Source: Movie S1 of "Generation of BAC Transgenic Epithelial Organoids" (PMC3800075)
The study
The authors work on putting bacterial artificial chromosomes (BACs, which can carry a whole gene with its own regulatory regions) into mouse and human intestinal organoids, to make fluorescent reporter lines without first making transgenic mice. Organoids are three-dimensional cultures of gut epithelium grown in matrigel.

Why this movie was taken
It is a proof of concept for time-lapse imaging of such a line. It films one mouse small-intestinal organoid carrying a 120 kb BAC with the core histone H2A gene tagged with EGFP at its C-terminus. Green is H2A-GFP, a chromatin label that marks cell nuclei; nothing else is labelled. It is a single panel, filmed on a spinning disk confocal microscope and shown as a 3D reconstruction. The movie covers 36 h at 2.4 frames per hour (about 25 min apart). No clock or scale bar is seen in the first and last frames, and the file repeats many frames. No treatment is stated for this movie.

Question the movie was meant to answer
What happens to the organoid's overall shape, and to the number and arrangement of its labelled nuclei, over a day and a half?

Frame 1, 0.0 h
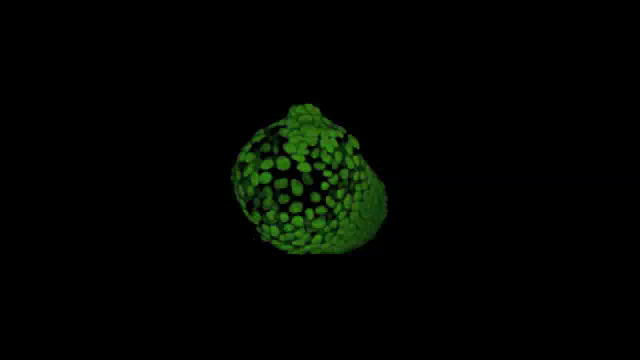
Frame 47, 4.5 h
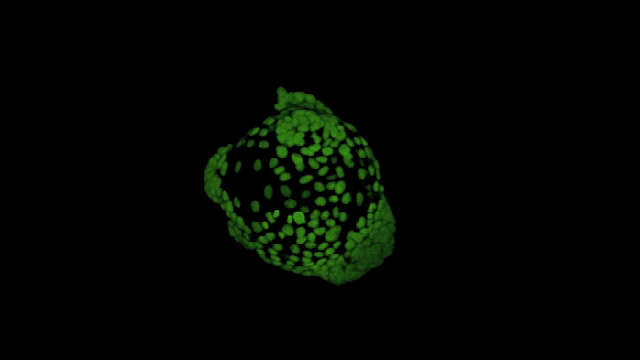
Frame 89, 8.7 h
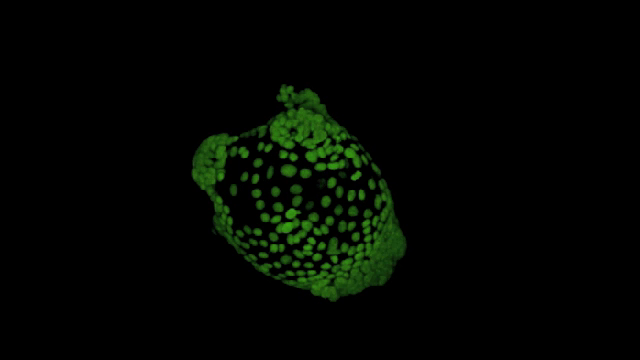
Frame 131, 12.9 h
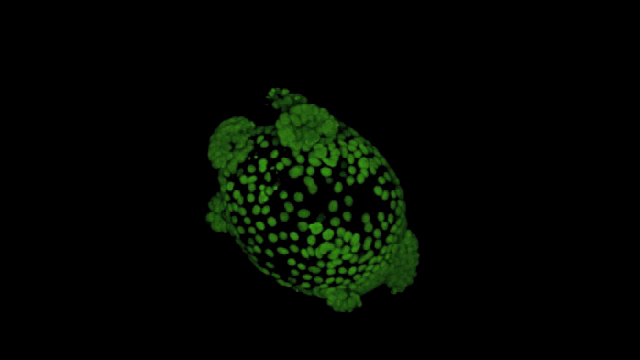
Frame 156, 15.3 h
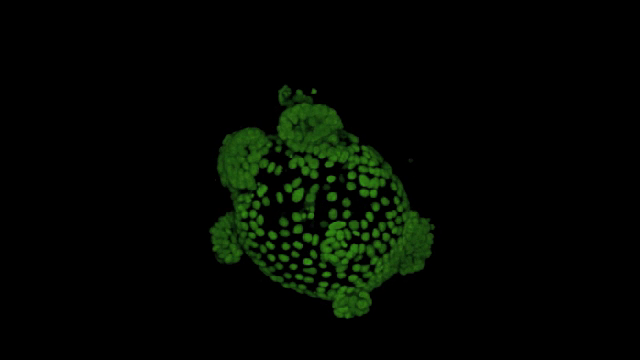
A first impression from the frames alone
Wall nuclei become smaller and more numerous while the wall is being stretched. Seen: nuclei at 1-2 h are large ovals. By 6-8 h most are clearly smaller and more numerous, although the cyst has widened. Bright bars and pairs appear in the same sheet in this interval. Known: stretching alone tends to flatten nuclei and widen them face-on, and stretch can trigger division in other epithelia. Inference: inflation may have released a clustered round of divisions among thin wall cells, with daughters not yet regrown. Cells in the stretched wall may therefore not be simply differentiated. Falling tension or changes in nuclear depth are alternatives.

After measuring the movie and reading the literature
Thin gut-cyst wall cells divide before budding
In one swelling mouse gut organoid, nuclei in the thin wall became smaller and more numerous over the first 8 hours, in good part because wall cells were dividing, and clear divisions then became rare in the hours before the swollen cyst collapsed.

Not testable here: what caused the divisions, DNA content, cell identity, and whether this repeats. There is one nuclear-labelled organoid.

Early on the organoid is a thin-walled cyst with a few dense patches that later become buds. The first reader saw wall nuclei becoming smaller and more numerous as the cyst swells. This is real. After removing repeated frames, median face-on area falls from 68-81 px² in the first 1.7 h to 53-56 px² by 8 h. To exclude nuclei merely spreading into view, I followed a patch pinned to ten tracked nuclei. It goes from 40 nuclei to 51, then 46.

Division is clearly part of the cause. Seventeen of 33 candidate wall nuclei enlarge, then halve in one step, several with a bright bar or separating pair. Rising number accounts for about 60% of the fall in mean nuclear area. The rest is not division: total nuclear area falls 8%, 14 nuclei with no detected division shrink about 13% (p=0.08), and size keeps drifting down later, when clear divisions are absent. The patch also loses nuclei between tp15 and tp20, so its count carries an error comparable to the net gain.

Stretch as trigger is untested and not favoured. The patch widens only about 10% while the outline grows 35%. Events look densest at 3.3-4.6 h, but scan tests do not separate this from chance (p=0.19-0.37). Paired bodies are visible from 0.8 h.

Clear divisions then become rare. I rescored 51 shuffled, rotated candidates without times. Fifteen were clear, all before 9 h and none at 9-15 h; with uncertain ones, 22 and 3. Eligible exposure was similar, 733 and 836 nucleus-steps. Without selection by eye the fall is 1.8- to 4.6-fold, and a later patch gains no nuclei, 67 to 63. Against this, a tracking-free proxy shows no fall, late sensitivity was not measured, and I had seen many events before masking. A decline is likely; a full stop is not shown.

The paper mentions cell division only in general. Figs 1 and 3 give stills without counts. Nearest is PMC6023609, which filmed divisions in thin-walled spheroids. Small nuclei after division (PMC9388485) and rare division away from crypts (PMC9708068) are also known. What remains new is the timing of the decline in one cyst.

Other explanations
Stretch-triggered clustered round (first reader). About 10%; not tested by perturbation. For: the rate is highest at 3.3-4.6 h (7 in 132 steps against 10 in 601, p=0.02, window chosen after looking). Against: scan tests within the first 9 h give p=0.19-0.37; patch stretch is only about 10% (up to 16% at its peak); paired bodies are already visible at 0.8 h.

Shrinkage, tilt or depth change without division. A real second contributor, about 40% of the area fall at tp20; about 20% likely to be the larger part. For: 8% loss of total nuclear area, 0.87 ratio in 14 unflagged nuclei, continued drift after 9 h. Against: one-step halving in 17 tracks; number alone accounts for the whole fall at tp15.

Small nuclei entering from dense patches or by rotation. Explains much of the raw count rise (17 to 62 isolated nuclei). About 10% as main cause, since the pinned patch also gains nuclei; nuclei crossing its edges were not counted.

Fragmentation by cell death. Below 5% in this interval: fragments are seen mostly at 12.4-15 h; 10 of 17 accepted daughter tracks lasted over 7 h.

Late division missed by the detector. About 25% as the explanation of the decline: nuclei are smaller and more crowded later. Eligible exposure was not lower later (836 against 733 steps), but late sensitivity was not measured.

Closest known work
Nearest: PMC6023609 (McKinley 2018; opened by keyword). Divisions filmed with H2B-GFP in adult organoids made spherical by added Wnt, and in fetal spheroids. Same: thin-walled cyst cells divide. Differs: about daughter placement, not nuclear size or a later decline.

PMC9388485 (light-sheet framework 2022; opened by keyword). Nuclear volume is smallest just after division, cell volume falls as nuclear density rises, and division synchrony varies and is lost. Differs: organoids from single cells, 3D volumes.

PMC9708068 (opened by keyword): crypt tracking; cells born more than 60 µm from the crypt bottom rarely divide; sisters usually behave alike. PMC10438469 (opened by keyword): nondividing cells are abundant in the villus-like region. Both concern crypts of budded organoids.

PMC7580893 (opened by keyword): divisions initially synchronised, less so later.

PMC9626719 (opened by keyword): cyclic stretch raises Ki67; it cites Tallapragada 2021 on lumen inflation, which my search did not find.

PMC10530101, PMC12571905 (abstracts only): stretch promotes epithelial mitosis, via Piezo1.

Left as new: only the timing in one organoid, that clear wall divisions fall off after about 9 h while the cyst is still swollen.

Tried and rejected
- First segmentation missed central nuclei; only its body outline was kept.
- Raw count of isolated nuclei as proliferation: depends on spacing; replaced by the material patch.
- Claim that division explains nearly all of the size fall: narrowed to about 60%.
- Burst within the first 9 h: not significant.
- Bright-small-nucleus proxy: did not fall later and is confounded by small nuclei.
- Automated sister pairing: unreliable; several sisters lasted one time point or none was found.
- Projected GFP as DNA content: not valid in a rendered 8-bit movie.

